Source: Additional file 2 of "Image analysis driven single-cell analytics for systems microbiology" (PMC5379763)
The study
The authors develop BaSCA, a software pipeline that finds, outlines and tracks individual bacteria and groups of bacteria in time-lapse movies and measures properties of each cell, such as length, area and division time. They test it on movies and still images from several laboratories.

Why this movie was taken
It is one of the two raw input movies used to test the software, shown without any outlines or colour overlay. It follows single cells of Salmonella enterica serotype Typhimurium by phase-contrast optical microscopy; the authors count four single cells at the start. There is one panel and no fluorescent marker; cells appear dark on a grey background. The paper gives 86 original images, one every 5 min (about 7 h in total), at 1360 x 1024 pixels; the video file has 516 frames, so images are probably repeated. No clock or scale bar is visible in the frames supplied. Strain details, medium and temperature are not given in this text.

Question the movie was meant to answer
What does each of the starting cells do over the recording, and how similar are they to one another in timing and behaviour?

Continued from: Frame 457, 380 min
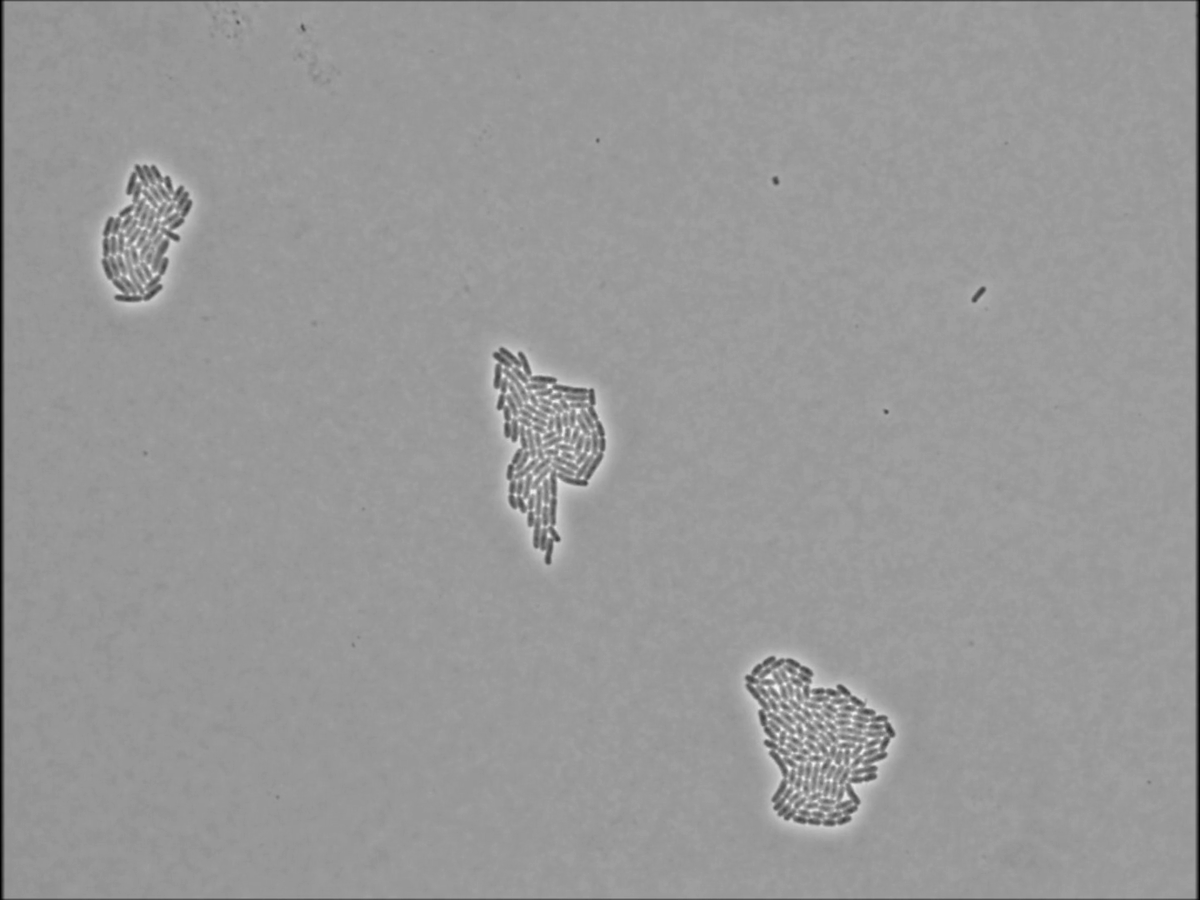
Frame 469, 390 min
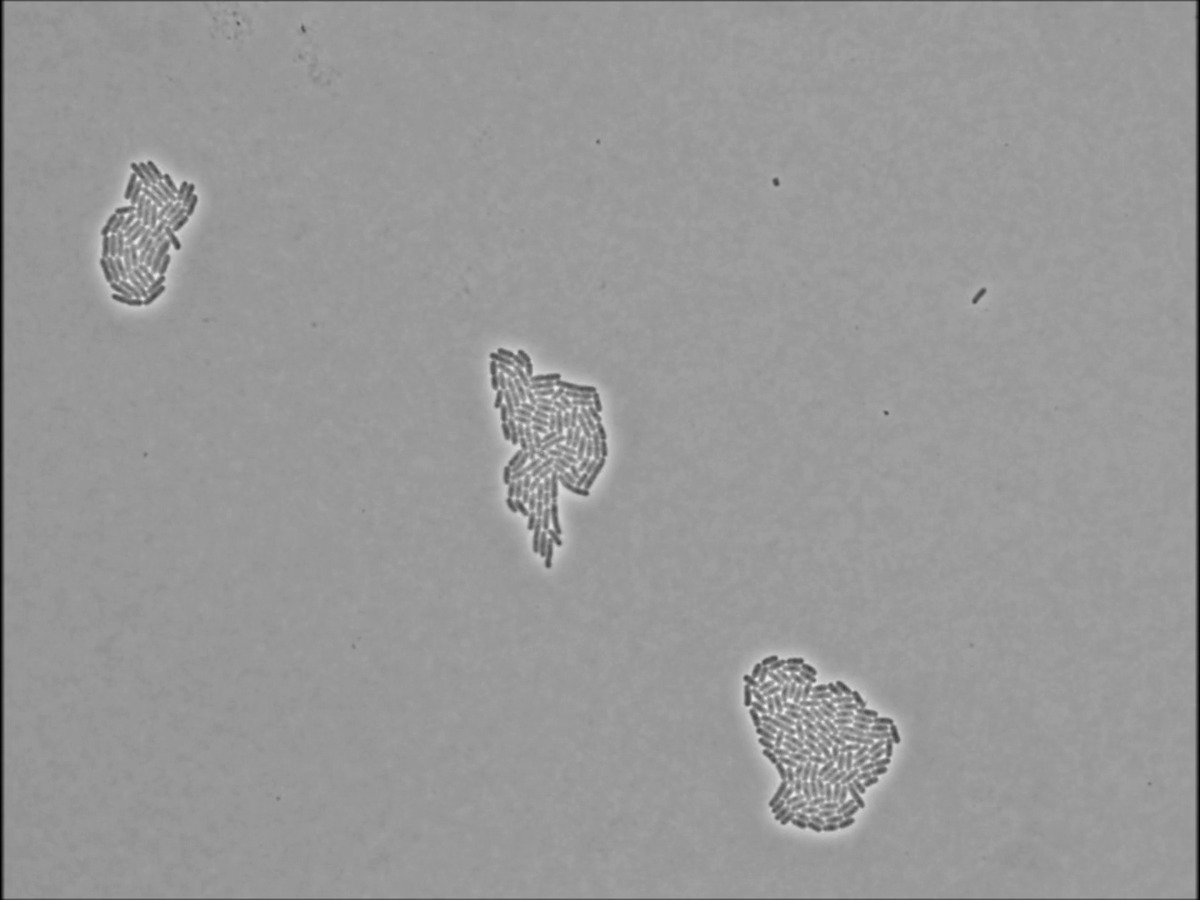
The three active clones resume elongating after their shared pause, and the lowest one takes up part of its growth by packing its loose edges. Each footprint grows by about 12-13% in these 10 min, reaching about 7% in the last 5-min step, close to the pace before the pause. So quick a return in all three clones fits a temporary, shared disturbance better than a lasting limit on nutrients or space.

By 385 min the splayed rods on the lowest clone's lower right flank have turned along the margin and joined a smoother edge, and by 390 min the left flank is smoother too. A cell at the right corner swings downward while one at the upper left turns nearly upright. Pushing from neighbours probably causes these rotations, with adhesion or gel contact limiting protrusion.

On the left clone, the short crosswise cell swings toward the flank as the upper right arm spreads outward. In the central clone, divisions continue, rods at the bulge's lower corner tilt downward, and the tail hardly lengthens. The right founder remains arrested.

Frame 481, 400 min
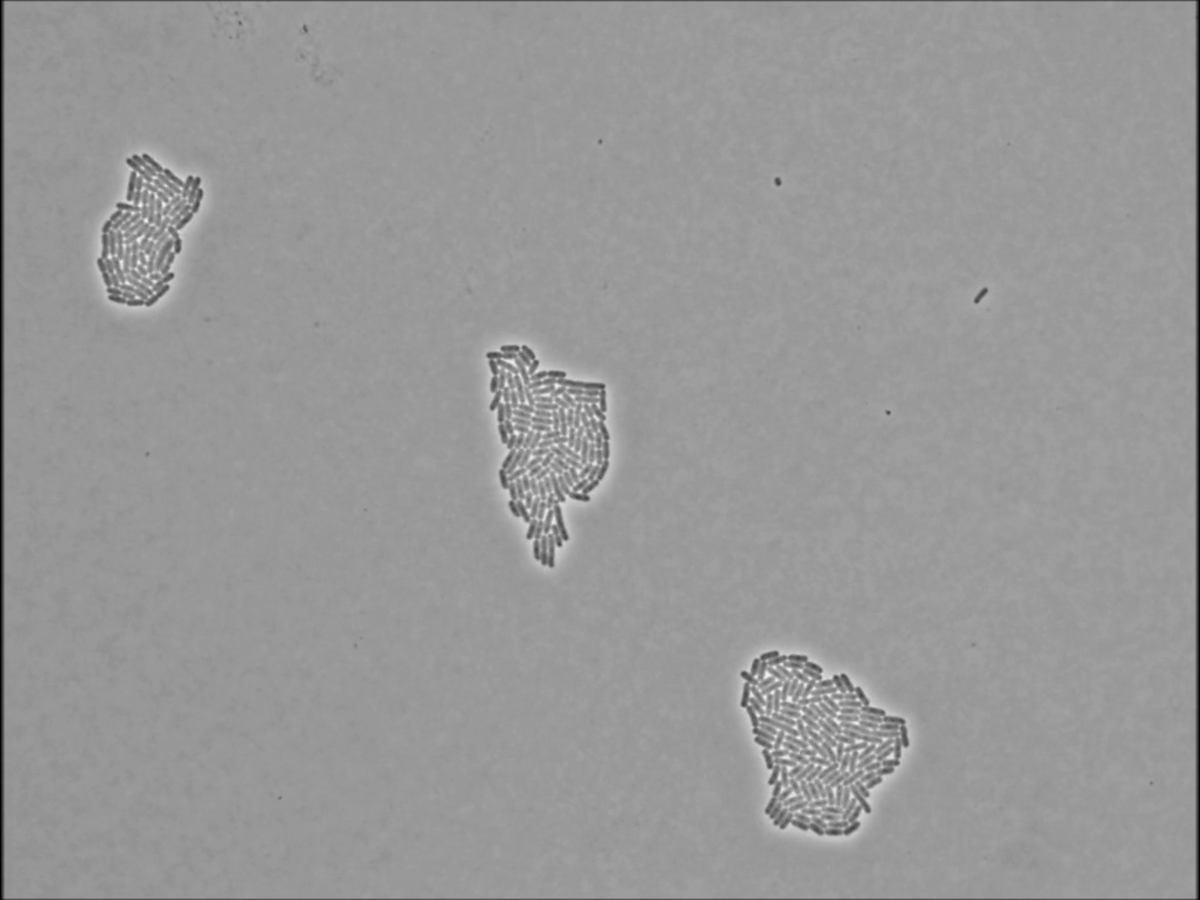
The three active clones are elongating at nearly their earlier pace, and much of this growth goes into filling notches in their outlines. The central clone shows it best: its tail hardly advances, yet its left-flank notch fills and the cleft between bulge and tail shrinks as rods press in from both sides. Its pointed tail becomes blunt as neighbouring files catch up with the leading cell, while a rod beside it splays outward. Its upper edge straightens into a square corner by 395 min, probably because the rods there push along that edge.

The left clone goes through another round of division, with shorter cells and new breaks spreading through it mainly from 395 min, about 45-50 min after its last wave. Its short crosswise cell folds flat against the flank by 400 min, probably under pressure from growing neighbours. The lowest clone's left waist and upper notch become shallower.

All three footprints gain about 14-16% in 10 min, doubling roughly every 47-53 min, so the standstill after 355 min was temporary. Few new divisions are clear in the lowest clone, and the right founder remains arrested.

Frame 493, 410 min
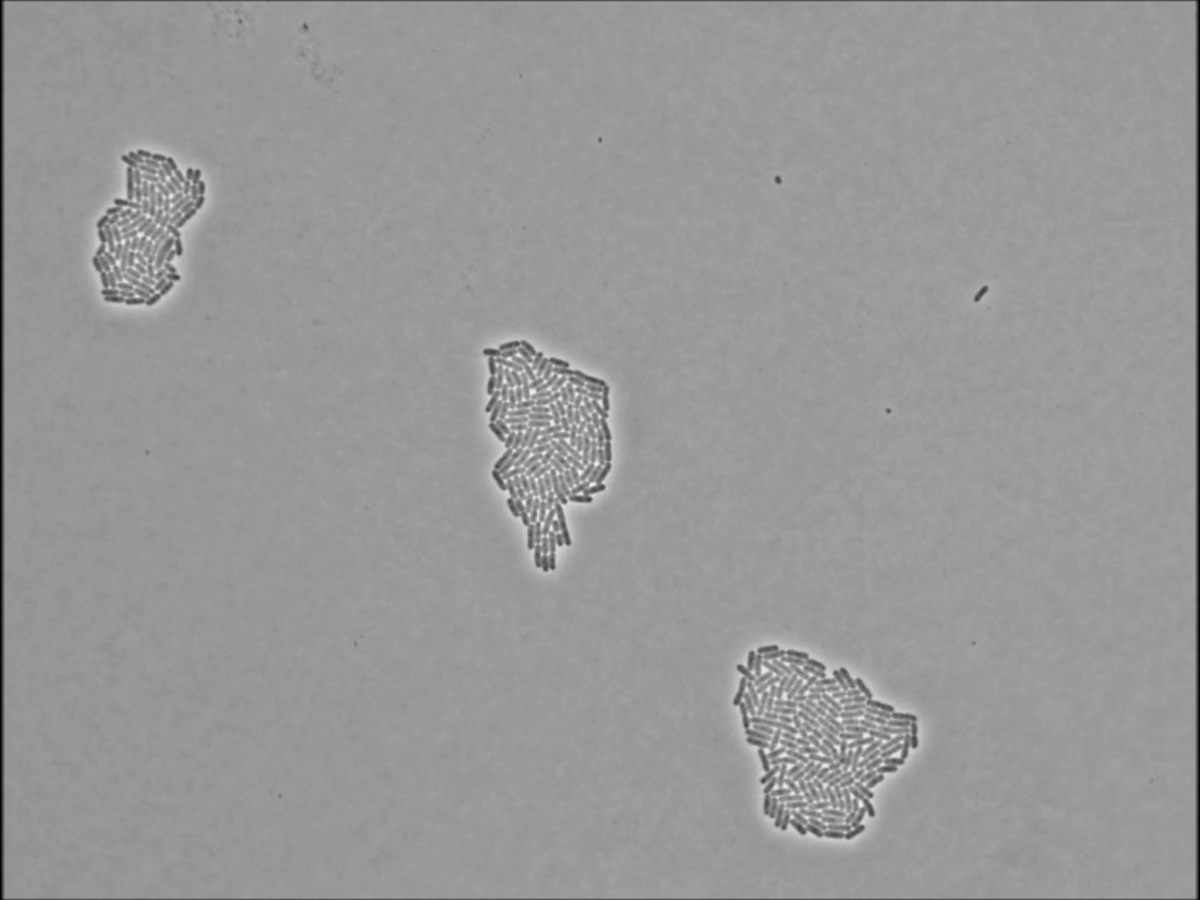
The three active clones keep expanding, but the central one now rearranges more than it spreads. By 405 min its upper notch is filling as rods there turn and fan out, and its flat upper edge tilts into a slope, softening the square corner seen earlier. The left flank folds inward at the waist while rods below it push outward, reopening a notch there, so notch filling is not the one-way process my last note implied. Growing rods probably buckle wherever the margin offers least resistance. The tail barely advances, though shorter cells in it suggest that some divisions of the next round have begun.

On the left clone, the oblique rods at the upper end have swung crosswise by 410 min, making a broader cap, while rods lower on the right flank jut out and open a small notch. The lowest clone expands more evenly, its right corner pushing outward. Its overall extent grows by roughly 14%, still showing no decisive slowing. The right founder remains arrested.

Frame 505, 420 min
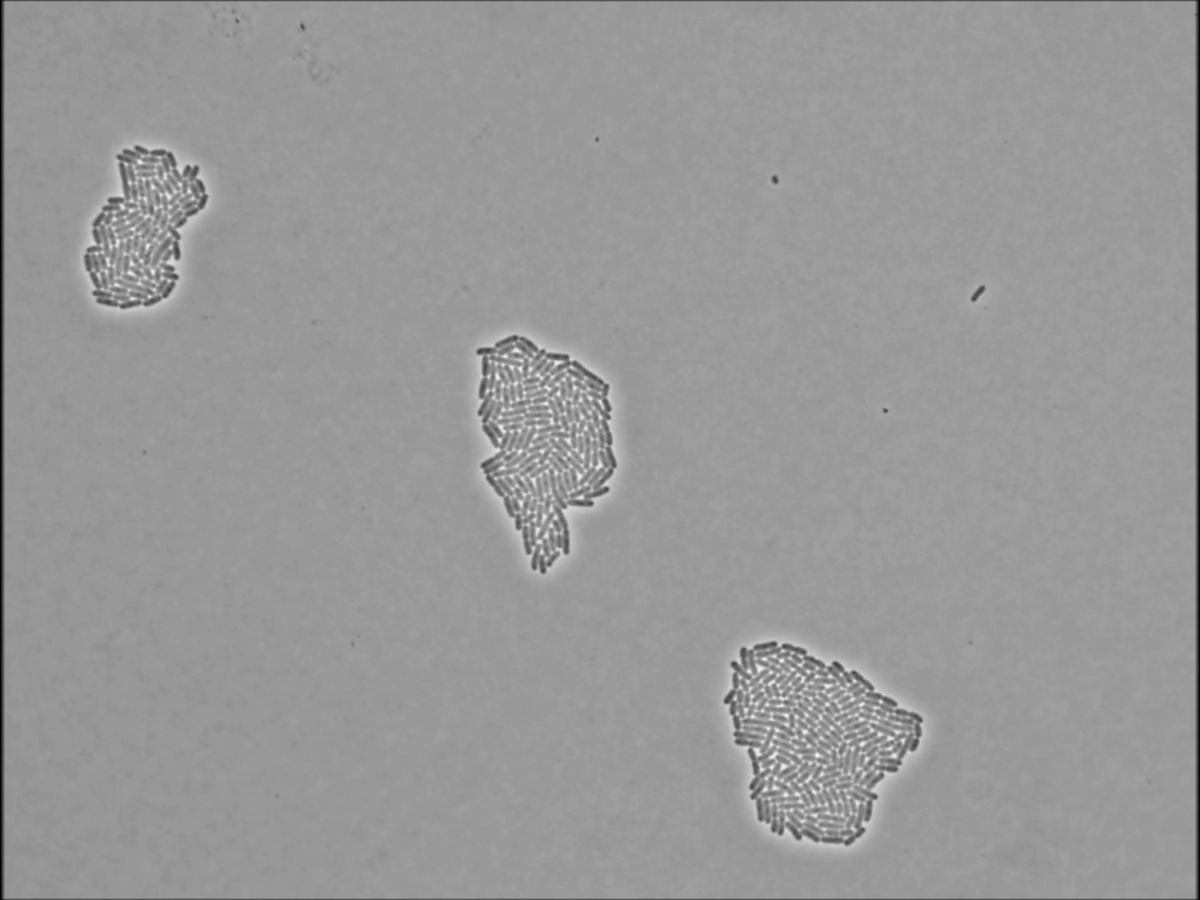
After seven hours, all three active clones are still growing, while the right founder remains a single short rod. The clones' footprints each increase by roughly 15%, doubling about every 50 min, slightly slower than the 45 min or so that the central and lowest clones reached earlier.

The lowest clone enters another round of division: new breaks begin by about 410 min, and by 420 min much of the clone consists of short daughters, about 45-50 min after its last wave. The central clone has barely begun its next round.

The central clone broadens more than it lengthens. By 415 min the rods jutting from its tail's left flank lie along a straighter edge, and between 418 and 420 min the parallel files at the tip break ranks, with cells tilting obliquely. Fresh septa probably act as hinges there while growth behind compresses the tip. The left-flank notch persists as rods below it push outward, while the right margin bulges. The lowest clone's upper-right notch becomes shallower, and the left clone spreads mainly at its lower left.

Clone size runs lowest, central, left, which is not the order of first division, since the left founder divided before the central one.

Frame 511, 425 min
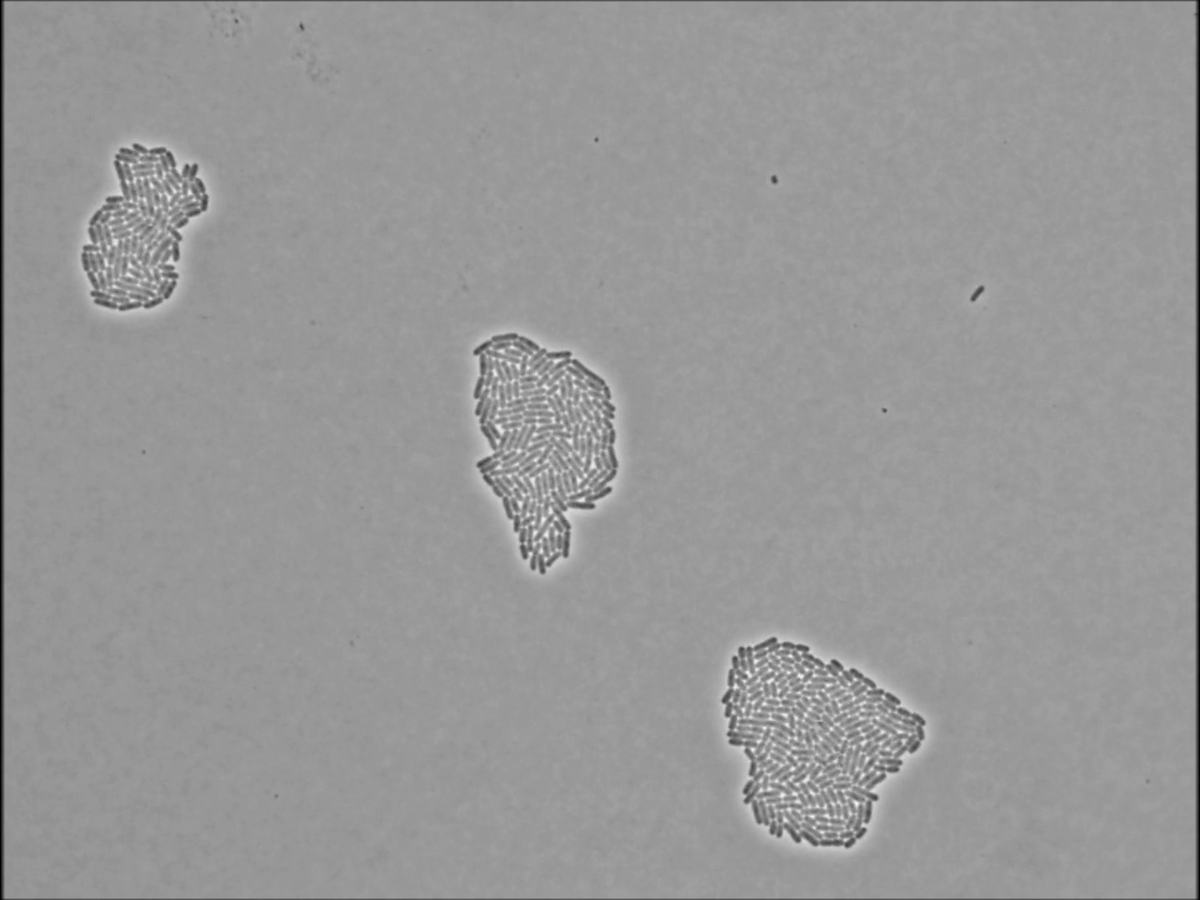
The three active clones are still expanding as the recording ends, by roughly 6-7% in footprint in the one new exposure, which corresponds to a doubling time near 50-60 min; one 5-min step is too little to separate this from the previous pace. The lowest clone continues its division wave and is now mostly short cells.

Growth again rearranges the margins. In the central clone, the crosswise rod at the upper left corner tilts down into line with its neighbours, rounding the top, while the right margin bulges and the tail's right file bows outward. The tip hardly advances, so compression there is probably relieved sideways. The lowest clone's top-edge rods tilt, and rods below its left waist push outward.

Overall, three founders shared a similar cycle after a slow start. The lowest clone's lead mainly reflects its earlier first division, but the left clone ended smallest although its founder divided before the central one, partly because one of its early cells stopped growing and dividing. The right founder gained no visible bulk in about seven hours; dormancy and death cannot be separated without a viability test or longer observation.

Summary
*Salmonella* builds a clonal microcolony by elongating at nearly constant width, splitting at midcell and keeping its daughters beside it. Three of the four founders lengthened slowly from the first 15-20 min and were 50-60% longer by 60 min. A gap between daughters showed at midcell at about 100 min in the lowest, 115 min in the left and 135 min in the central founder. Growth then quickened until clone footprints doubled about every 45 min in the central and lowest clones and every 50 min in the left. Division waves came about 40-50 min apart, drifted out of phase between clones and included stragglers. Sisters slid side by side, and growing rods probably pushed against adhesion and friction, folding the clones. The central clone buckled from about 286 min, formed a rounded bulge by 345 min and kept a tail. Margin cells often turned along the edge, as in *E. coli* microcolonies (PMC6180060), while notches filled and sometimes reopened. Between about 355 and 375 min all three clones almost stopped expanding together, kept dividing, and then recovered. All were still growing at 425 min. One cell of the left clone stopped growing by about 245 min and was not seen to divide. The right founder stayed a single short rod throughout.

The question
The movie answers this partly. It clearly shows that three founders proliferate and one does not: compare 0, 145 and 425 min, where the right founder remains a single rod. First-division timing is also clear: by the same sign, a midcell gap, the lowest founder leads the left by about 15 min and the central by about 35 min (frames from 95 to 140 min). Later growth is similar but not identical, with the left clone somewhat slower. Crowding hides many individual divisions after about 200 min. Final clone size does not simply follow first-division order: the left divided before the central, yet its clone ended at little more than half the central clone's footprint. The movie cannot say why the right founder failed to grow.

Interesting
1. One founder never visibly grew beside healthy clones. It could be dormant, damaged or dead. The arrest is certain over seven hours, its cause unknown, and one cell gives no frequency. Viability dyes, a ribosomal reporter and longer imaging of many founders would help.

2. A cell stopped growing inside an active clone. The outer flank rod of the left clone, born at about 165 min, lengthened until about 245 min and then neither grew nor visibly divided while its relatives did. Its loss explains part of why the central clone outgrew the left, but not all: the central founder also grew longer before dividing, and its clone grew a little faster from early on. The arrest is clear, its cause unknown. Reporters for DNA damage, chromosome segregation or the stringent response would help.

3. All clones paused together without pausing division. From about 355 to 370 min footprints grew only 1-2% every 5 min instead of 6-9%, then recovered by about 390 min, while the lowest and central clones went on dividing and made short daughters. Synchrony across separate clones suggests a shared change, such as temperature; the movie does not record one. Logging temperature and medium conditions during imaging would test this.

4. Clones fold near cell junctions and apparent new septa. Septa may act as hinges that release growth compression sideways. The folding is clear, but the mechanism only probable. Labelled FtsZ and membrane would show whether septation precedes bending; varying gel stiffness or using adhesion mutants would test the mechanics.

